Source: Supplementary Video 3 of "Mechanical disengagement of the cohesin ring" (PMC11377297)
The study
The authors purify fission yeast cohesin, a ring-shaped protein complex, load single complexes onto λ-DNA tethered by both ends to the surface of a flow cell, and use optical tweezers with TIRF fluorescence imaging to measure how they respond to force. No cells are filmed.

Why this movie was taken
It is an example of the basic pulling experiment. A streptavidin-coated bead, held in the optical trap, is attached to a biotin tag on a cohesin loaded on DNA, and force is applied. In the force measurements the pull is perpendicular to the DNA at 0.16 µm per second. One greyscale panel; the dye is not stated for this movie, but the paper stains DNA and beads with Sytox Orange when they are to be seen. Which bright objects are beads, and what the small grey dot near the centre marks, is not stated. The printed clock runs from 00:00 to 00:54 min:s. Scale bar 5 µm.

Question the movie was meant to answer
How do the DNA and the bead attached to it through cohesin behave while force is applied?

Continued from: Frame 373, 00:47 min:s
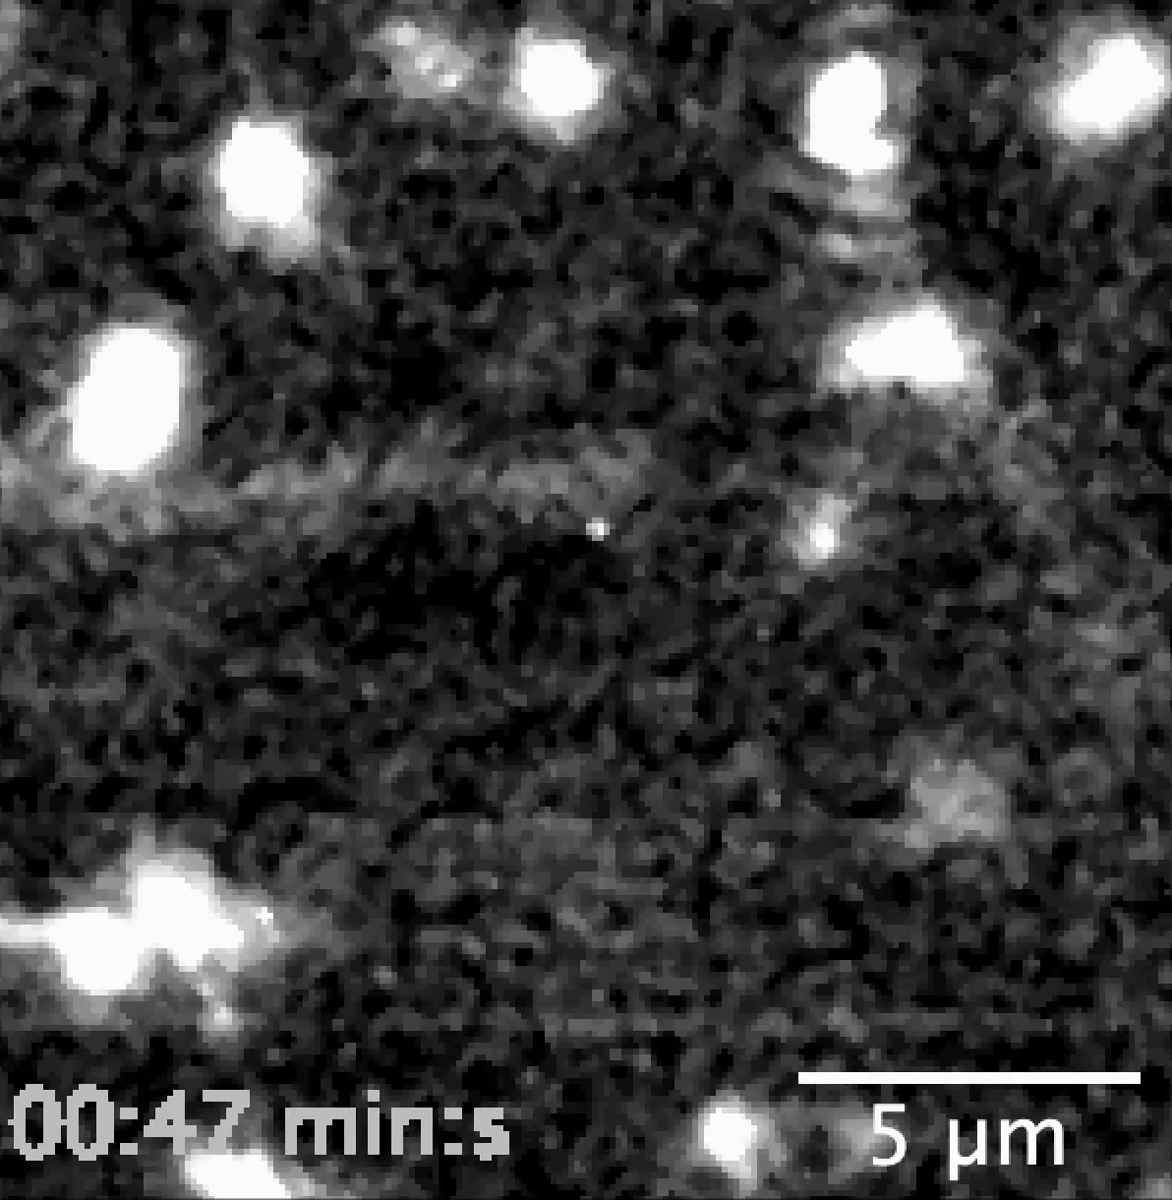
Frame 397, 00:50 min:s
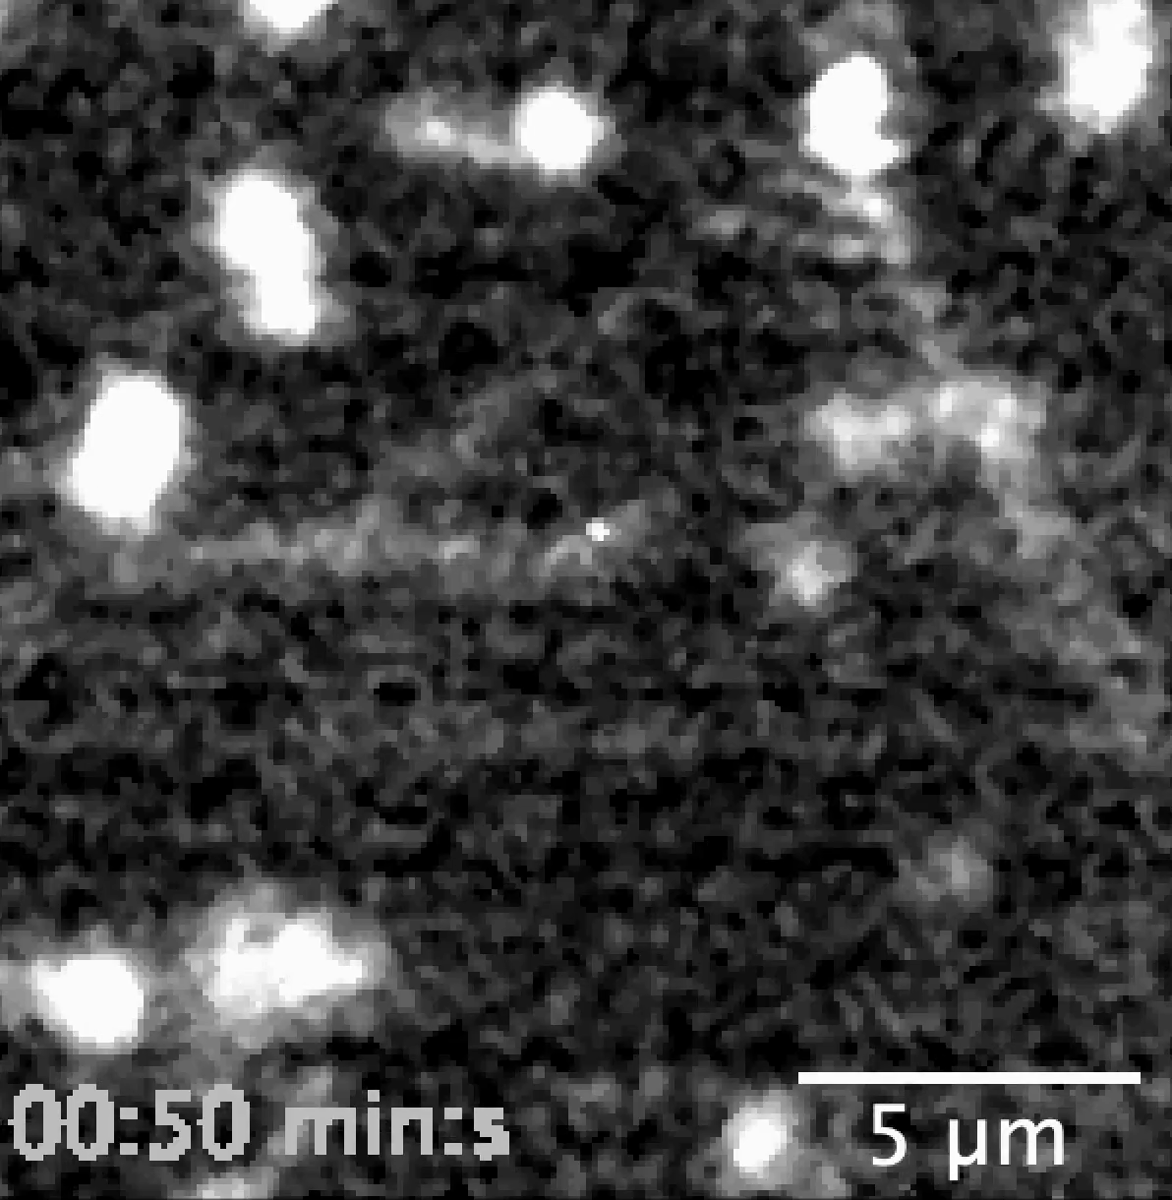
The link between bead and upper DNA is intact, and at 00:49 the pulled helix shows its highest apparent tension so far. A faint arc on the longer side at 00:48 becomes a thin, straight arm at 00:49, while a steeper arm descends on the short side, past the neighbouring coil. A stretched helix has less thermal freedom, so it should look thin like this. The geometry agrees: the straight path from anchor to bead to anchor is now about 1.55 times the distance between the anchors, whereas it was only 1.2 times at 00:32. Slack that let the arms blur earlier has mostly been used up. The almost level strand below lies apart from both arms, as an unloaded neighbour should.

By 00:50 the longer arm blurs again, but the short side remains traceable in part, so rupture is not shown. The bead stays still as most surface-held bodies and the level strand move about 0.8–1 µm away. The coil near the bead moves with them and spreads into a dimmer thread that overlaps the short arm, so contact with it remains possible. The tent reports a load-bearing link, but cannot separate cohesin from direct sticking.

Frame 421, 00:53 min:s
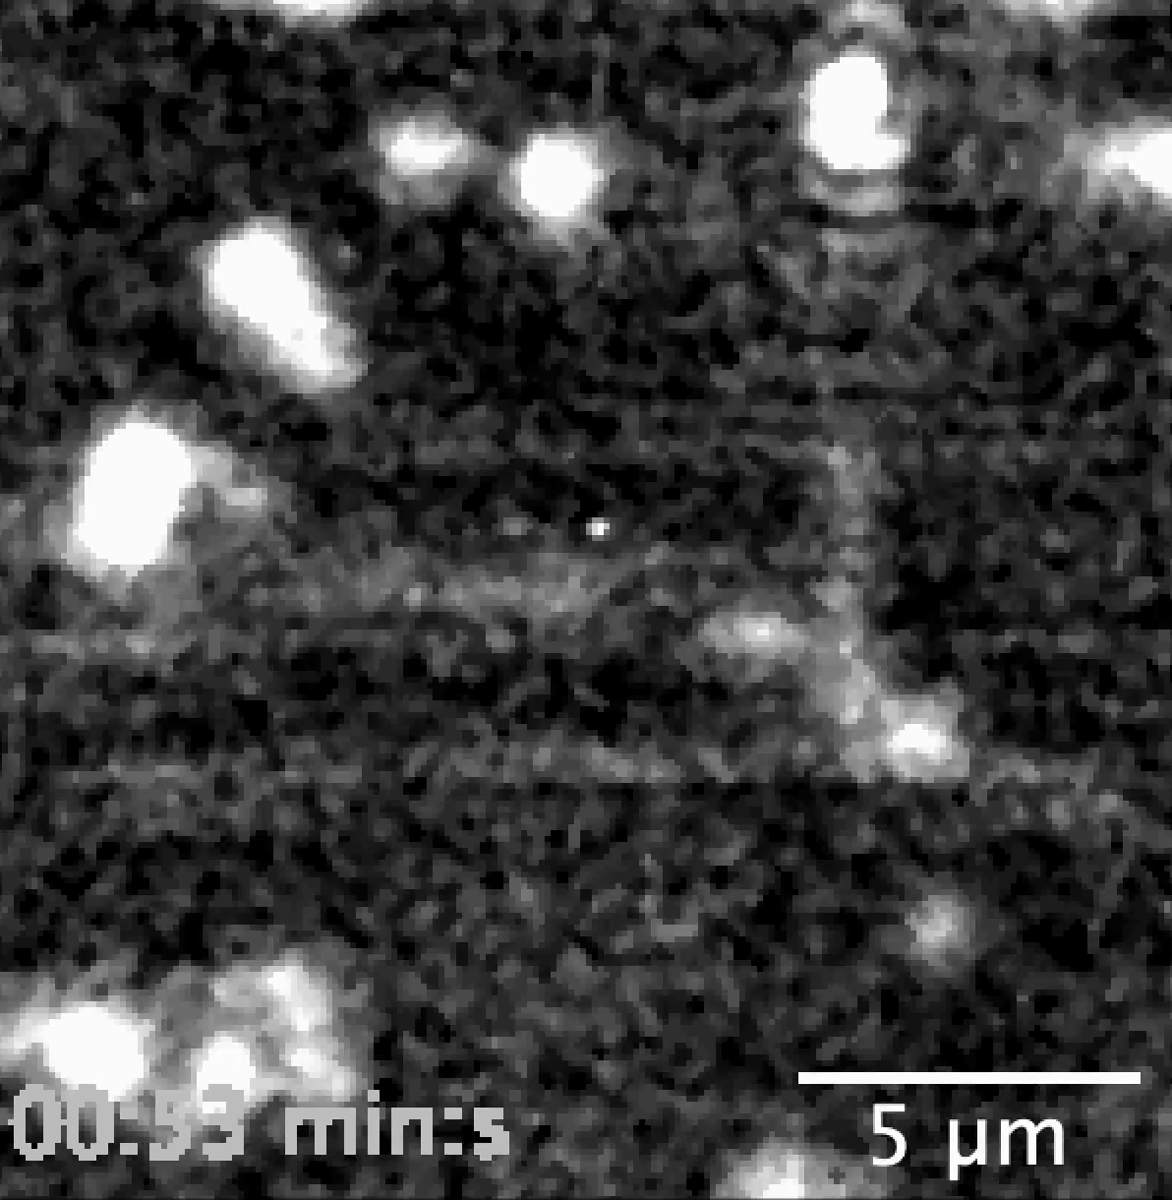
The link between the bead and the upper DNA gives way between 00:51 and 00:52. At 00:51 two arms still run nearly straight from the bead to the DNA's anchors, a path about 1.6 times the distance between those anchors. By 00:52 neither reaches the bead; a lower, thicker arc, probably the falling DNA overlapping its neighbour, lies several micrometres away. By 00:53 a nearly level strand spans both sides about 9–10 µm from the bead. It lies within about 0.7 µm of where the surface travel should have carried this molecule had it never been linked. Earlier fading was different, because no relaxed strand appeared in place of the tent.

The bead stays in the trap, shifting back by less than 0.1 µm away from the DNA at 00:52, a faint hint of lost load. The strand looks continuous, so the failure probably lies between bead and DNA rather than in the double helix or trap. Cohesin opening, biotin–streptavidin release or loss of a direct sticking contact would look alike.

After the release, the coil beside the short arm stretches out toward the released strand, about 5 µm in two seconds, while the surface moves only about 0.5 µm. It may have been swept along by the falling DNA, or may be a singly anchored coil extending by chance.

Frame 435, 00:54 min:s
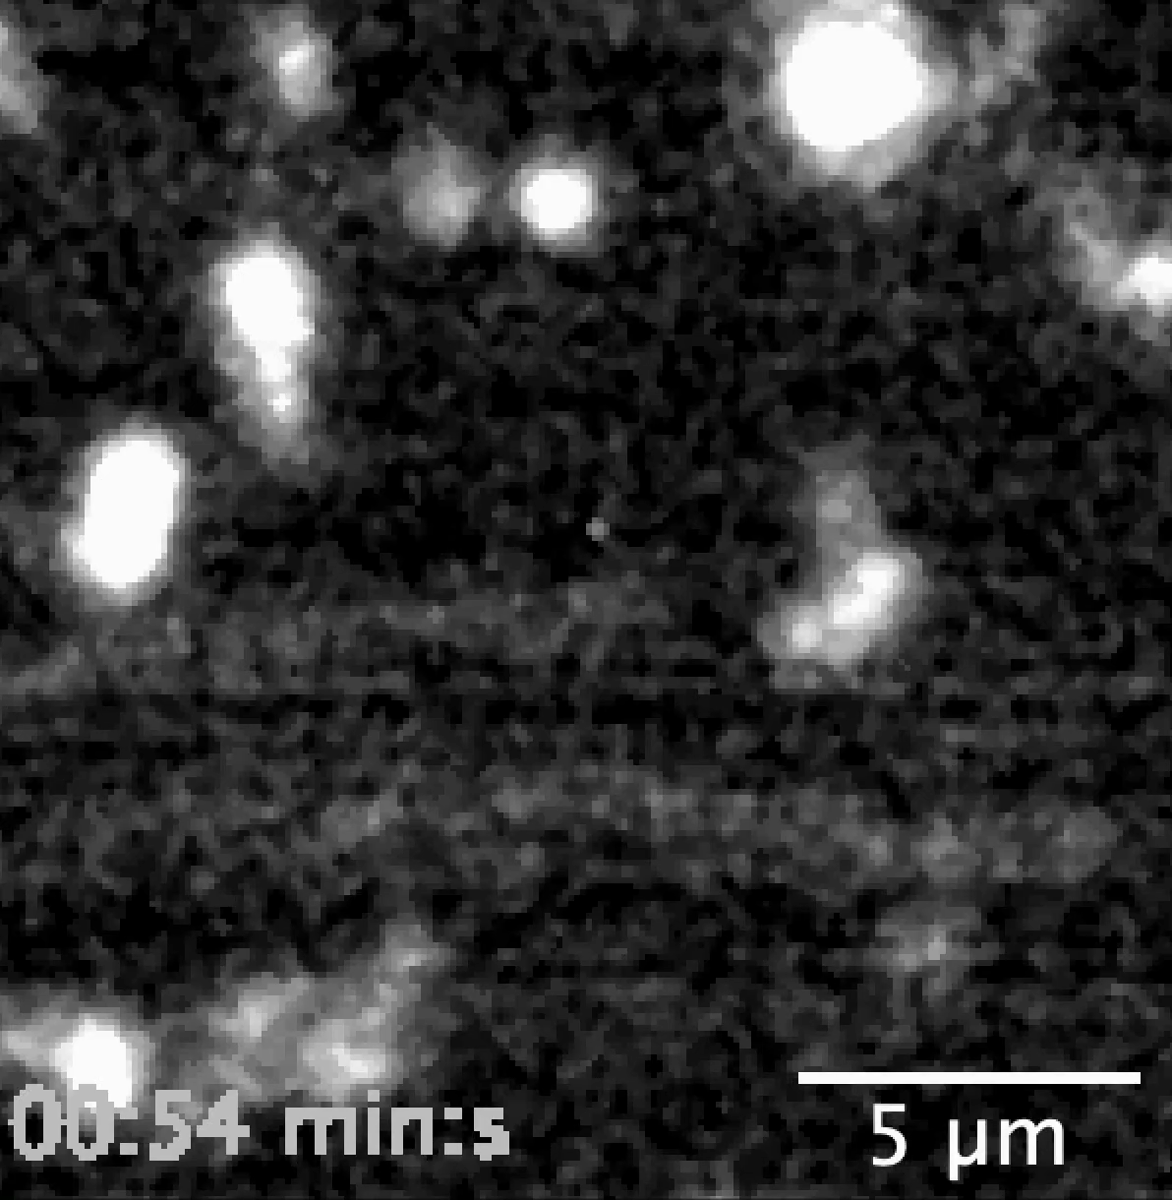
The upper DNA remains free of the bead and has gone slack again, so the failure inferred at 00:51–00:52 holds up. At 00:54 no arm reaches the bead. The released strand is a broad, blurred, shallow arc about 10 µm behind, spanning the same length of surface as before the pull and lying where the surface travel alone should have put it. That is as expected of an intact double helix still tethered at both ends. The fainter neighbouring strand and surface-held bodies move only a few tenths of a micrometre further away.

The bead looks rounder and has lost its faint arcs, probably through a change in height or focus, or because other material overlaps it; its small shift away from the DNA need not be trap recoil.

The coil that stretched out at 00:53 contracts about 2 µm toward the bead while the released strand moves slightly away. The two are therefore not firmly joined, and a singly anchored coil stretching and contracting fits best.

The linkage carried DNA into a deep tent and then gave way, but the broken bond remains unidentified.

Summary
Cohesin is a ring that can entrap DNA. In the design of this assay, one biotinylated ring links a trapped streptavidin bead to λ-DNA anchored at both ends, so the weakest connection limits the load. Until about 00:12 nothing moved but slack DNA and coils in thermal motion. A body that is probably the bead took a fixed place beside the upper strand at 00:11 and then stayed within about 0.1 µm. From 00:12–00:13 the surface-held material moved past it at a steady 0.25 µm/s by the printed clock and bar, and from 00:17 the DNA rose to the bead as a tent. The straight path from anchor over bead to anchor grew from barely more than the distance between the anchors to about 1.6 times that distance. The arms blurred and sharpened while slack remained, then looked thinnest and straightest at 00:49–00:51, so tension probably rose steeply only in the last seconds. A neighbouring strand ended at its own anchor, about 2.6 µm short of the bead, and stayed unloaded. Between 00:51 and 00:52 both arms left the bead. By 00:53–00:54 a slack strand lay 9–10 µm behind it, close to where this molecule would have been had it never been linked. The bead-DNA connection therefore failed, leaving the double helix apparently intact. Cohesin itself was never visible.

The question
The movie answers this partly. It shows the mechanical behaviour well: the bead holds still, the DNA is drawn into a tent (00:19, 00:27, 00:32, clearest at 00:49–00:51), the link persists for over 30 seconds, and the arms then vanish as slack DNA reappears at the expected place (00:52–00:54). The fading at 00:30, 00:35 and 00:44 was not loss of the link, since parts of the tent stayed on their lines to the bead. The authors caption the movie as force on a single cohesin until it ruptures. The frames give no force, and cannot show that cohesin made the link, that only one complex did, or which bond failed.

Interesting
First, the path over the bead at 00:51 is about 24–25 µm by the printed bar. Plain λ-DNA is about 16.5 µm long, and Sytox Orange adds 0.34 nm per dye, at most one per two base pairs (PMC4557362), which gives an upper limit near 25 µm. So either the DNA was heavily dyed and fully stretched, or the bar overstates lengths. If the pull was really at 0.16 µm/s, the bar would be about 1.5 times too generous and the path about 16 µm, again nearly full length. Both readings suggest high tension just before failure. Confidence is moderate for the geometry and low for the absolute length, because the authors say some preliminary experiments used shorter DNA. A bead of known size would settle the scale.

Second, the bead moved back by under 0.1 µm when the arms vanished. That fits a trapped bead losing its load. Confidence is low, since overlapping light could do this. Trap position and force recorded together would test it, while dyes on different cohesin subunits would show which parts leave with the bead.

Third, flexible DNA coils with their own surface anchors repeatedly met the bead and separated, whereas the tent persisted. Nonspecific DNA sticking may therefore be weak. Confidence is high that the coils travelled with the surface, low for the inference. Pulls with biotin-blocked beads or DNA without cohesin would test it.

